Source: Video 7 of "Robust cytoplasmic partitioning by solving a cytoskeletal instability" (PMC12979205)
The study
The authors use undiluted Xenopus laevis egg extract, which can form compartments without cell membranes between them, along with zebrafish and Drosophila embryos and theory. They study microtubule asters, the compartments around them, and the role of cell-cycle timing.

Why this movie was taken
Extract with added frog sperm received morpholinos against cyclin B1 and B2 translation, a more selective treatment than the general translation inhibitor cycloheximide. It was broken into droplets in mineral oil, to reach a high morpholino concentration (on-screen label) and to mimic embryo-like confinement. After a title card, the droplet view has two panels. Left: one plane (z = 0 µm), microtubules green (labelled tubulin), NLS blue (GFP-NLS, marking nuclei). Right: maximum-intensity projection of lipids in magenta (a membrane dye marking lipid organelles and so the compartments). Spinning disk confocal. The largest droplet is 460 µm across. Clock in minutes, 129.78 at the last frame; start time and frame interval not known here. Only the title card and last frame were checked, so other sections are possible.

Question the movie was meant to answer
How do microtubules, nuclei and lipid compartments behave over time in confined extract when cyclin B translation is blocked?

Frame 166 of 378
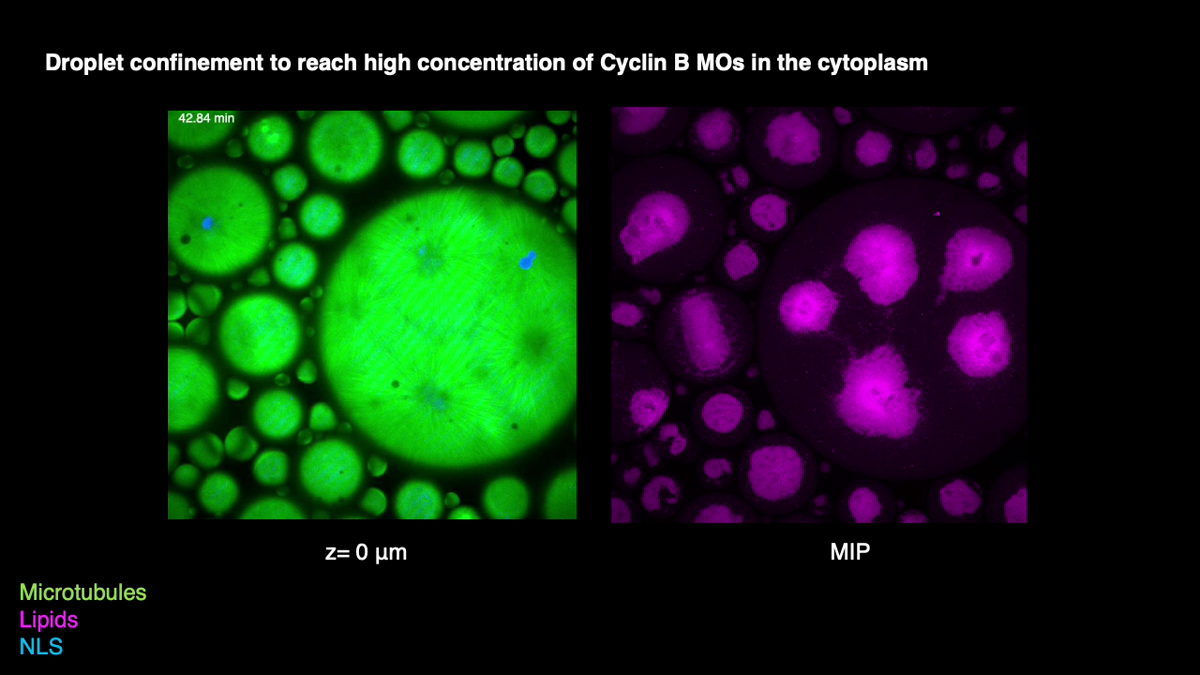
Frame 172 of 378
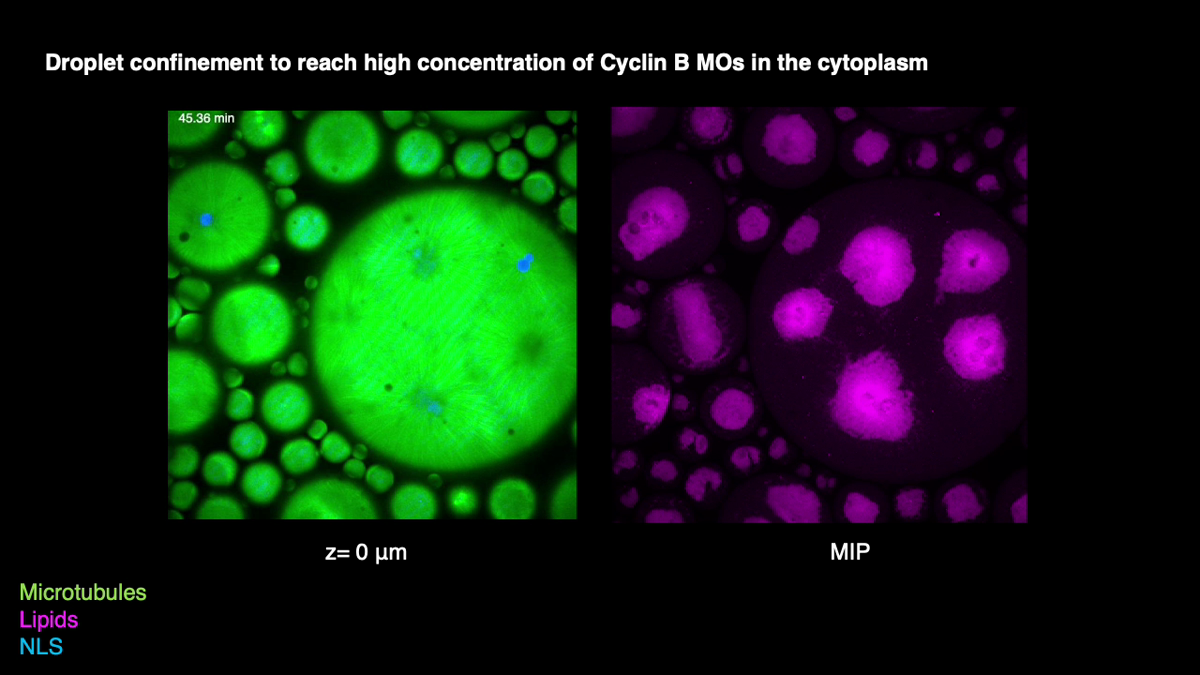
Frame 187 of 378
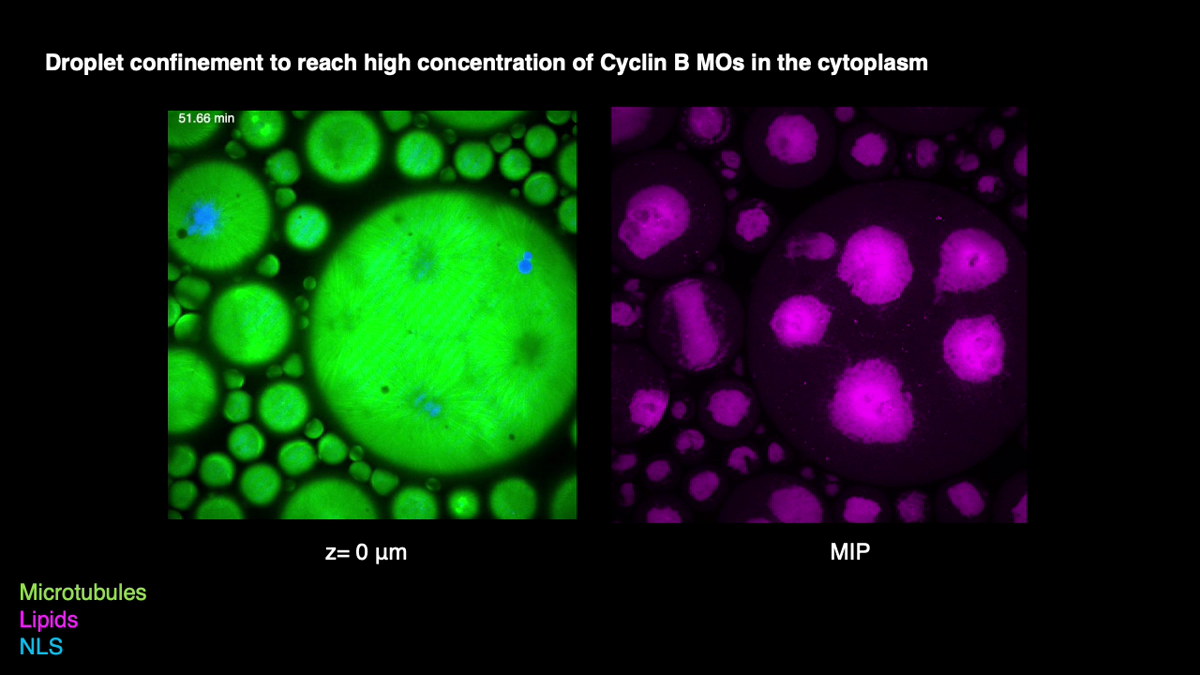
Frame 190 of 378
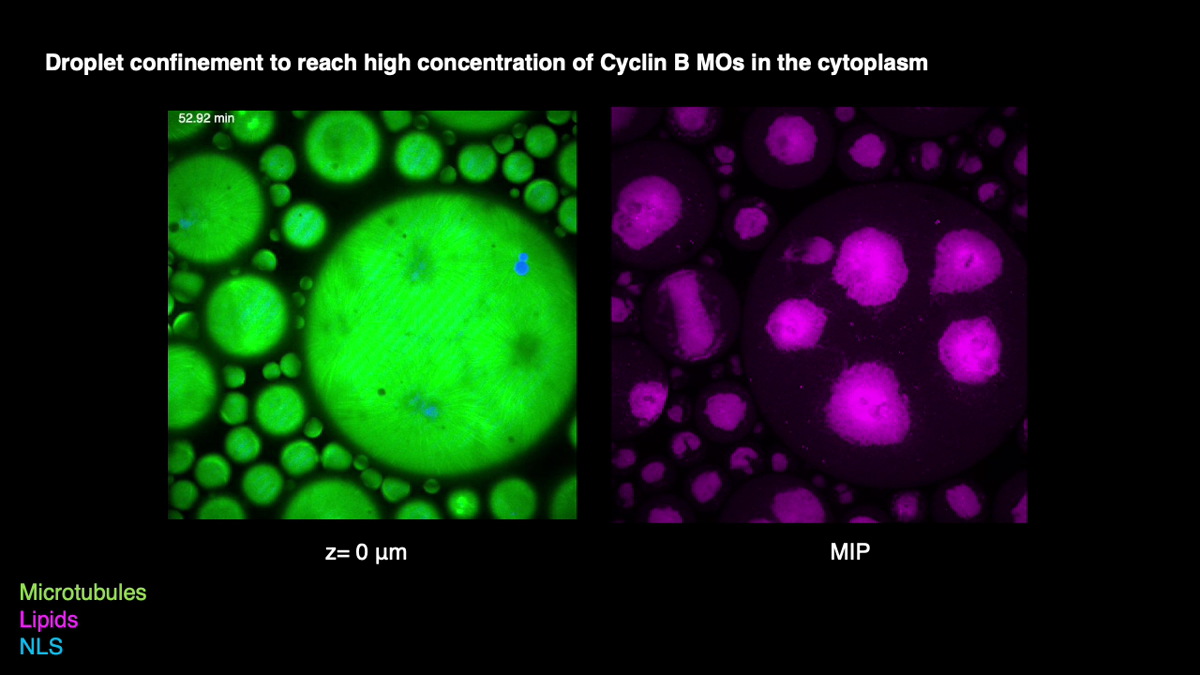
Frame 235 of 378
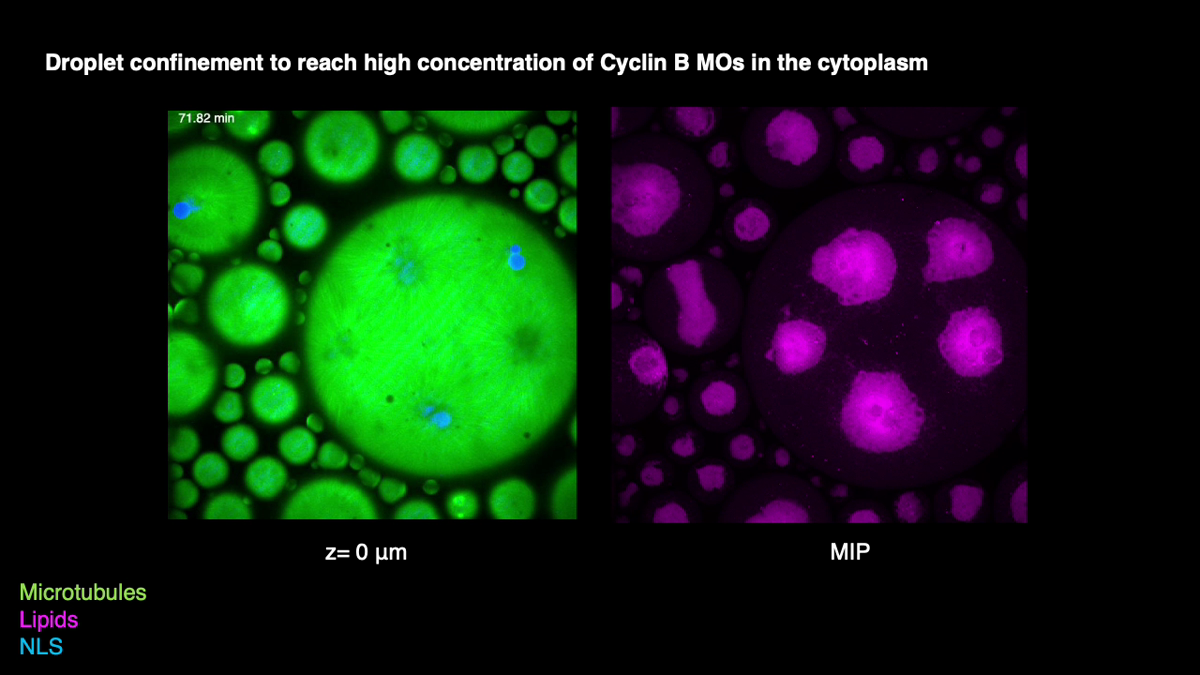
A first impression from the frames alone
The largest droplet's whole interior turns about 25-30 degrees as one unit after fusion stops. The notes call the plateau static, but the five-domain pattern turns counterclockwise as viewed. The bottom domain moves rightward, the right one upward, the upper-right and upper ones toward the left, and the left one downward. By-eye centroids give roughly 10 degrees from 43 to 72 min and 25-30 degrees by 130 min, with little turning from 28 to 43 min. The nuclear pairs change orientation in the same sense (the upper-right pair's small body swings from one side of the large body to the other), and a dark inclusion outside the domains follows. The medium and upper-left droplets shift slightly the opposite way around the largest one, which argues against camera rotation. Asters, nuclei and intervening cytoplasm therefore seem mechanically linked, perhaps as one connected microtubule network. Onset near the 44 min droplet coalescence makes rolling driven by oil or repacking the simplest cause; an internally generated, possibly chiral, torque is a speculative alternative.

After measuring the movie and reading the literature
Large extract droplet slowly turns as a whole
In one movie the largest droplet of frog-egg extract turned about 26 degrees counterclockwise over 80 minutes, edge and centre together, while the droplets around it did not, and what drove the turn is unknown.

What drives the turn was not established. Oil flow cannot be seen, and the best available proxy went against the simplest idea: over 50-130 minutes the droplet interior turned +28 degrees, while the shells of droplets just outside it turned -1.4 and -2.3. Six of six linked neighbours had shifted clockwise over 45-72 minutes, and the turning rate does not follow the droplet's jumps in position (r = 0.04).

The observation itself is real, in one droplet of one movie. Five of five lipid compartments move counterclockwise, by 23, 24, 25, 39 and 36 degrees between 43 and 126 minutes. They differ mostly while compartments still fuse and spread, and in the last quarter hour all turn at 0.20-0.28 degrees per minute. Four of four measurable nuclear pairs spin the same way, though the upper-right one only by 10 degrees, and the dark inclusion follows by about 24.

The clearest evidence lies between compartments. Lipid specks in four of four rings, from 15 to 222 um of a 230 um radius, turn 25.7-27.2 degrees over 55-130 minutes. The single plane agrees with the projection, centre errors hardly matter, and planted turns are recovered. The stationary surroundings also exclude a turning camera.

Timing needs correcting. The 44-minute coalescence gives a 1.3 degree step; sustained turning starts near 50 minutes and slows. From 18 to 43 minutes the z plane outside its centre shows no turn although asters are prominent. Fusion also had not entirely ended.

The idea that one microtubule network links everything is untested: when edge and centre turn alike, gel or liquid would be carried equally. I favour passive turning by unseen oil or film flow or uneven contact, at about 60%. An internal torque working against the coverslips is about 12-15%; a substantial tilt is also open, because the paper's figure is unclear about height. One of two other sizeable droplets clearly turns the same way late on, too few for any claim of handedness. No other opened movie has free droplets.

The paper uses the droplets only for invasion, and Fig. 4j and Figure R6a stop at 25 minutes, before the turn. The nearest paper opened, PMC7759381, shows extract components moving together as a gel. What is left is one measured droplet turn: a registration warning, and of wider interest only if it repeats with one handedness in isolated droplets.

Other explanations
1. Internally generated torque acting against coverslip or oil film. For: persistence about 80 min; neighbours do not co-turn; 1 of 2 other sizeable droplets turns the same way. Against: no counter-turning ring or plane seen; essentially no turning at 18-43 min with prominent asters; n too small for handedness. 15%.
2. Connected gel rotating inside a slipping outer layer. Against: 196-222 um ring turns 27.2 deg; only the last 8 um is unmeasured. 5%. A connected gel carried along is compatible and untested.
3. Three-dimensional rolling or tilt as a main part. For: sphere fit gives about 8 deg tilts and residual 2-7 um; upper-right domain moves out 148 to 181 um. Against: many free parameters; needs depths spanning about 210 um. Fig. 4i labels 120 um height, but the z2 = 120 um plane is drawn at mid-height and still shows asters, so height is uncertain and tilt is unresolved. 12%.
4. Fusion relaxation and spreading mistaken for rotation: explains scatter, cannot turn 4 of 4 speck rings by 26 deg. 7%.
5. Camera or registration rotation: excluded by checks. <1%.

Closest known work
Nearest opened: PMC7759381: frog egg extract asters, ER, organelles and actin move together as a deformable gel; it also cites whole-cytoplasm motion driven from a boundary, including C. elegans embryos rotating against the eggshell. Same: components move together. Differs: translation, unbroken extract, about 20% velocity variation. What is left as new: the measured near-rigid turn of one arrested extract droplet.
PMC12979205 (opened; source): same movie, reports invasion only.
PMC10133263 (opened): microtubule-kinesin vortex inside water/water droplets; purified motors, internal circulation.
PMC7173961 (opened): contracting extract in oil droplets; word search for rotation, swirl, vortex found no droplet rotation result.
PMC8304737 (abstract only): oil flow causes rotational flow inside water-in-oil droplets; imposed microfluidic flow.
Recalled, not opened: a 2017 PNAS paper on rotational flow of microtubules in confined Xenopus extract; not found by checks, so only a lead.

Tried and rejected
Went against my reading or failed: neighbour shell does not co-turn; 6 of 6 linked neighbours shift clockwise over 45-72 min; no link between jumps and rate (r = 0.04); upper-left droplet gives opposite signs by two measures; medium left droplet's two measures disagree from 55 min (11 versus 28 deg). Small-droplet rotations unusable. My first report rejected tilt from the 120 um height; withdrawn, because the figure is inconsistent about height. Mismatched-time control: only its low correlation (0.15) is used, because its shifts were biased by the search limit. First neighbour link gave no tracks and one script no output; redone.

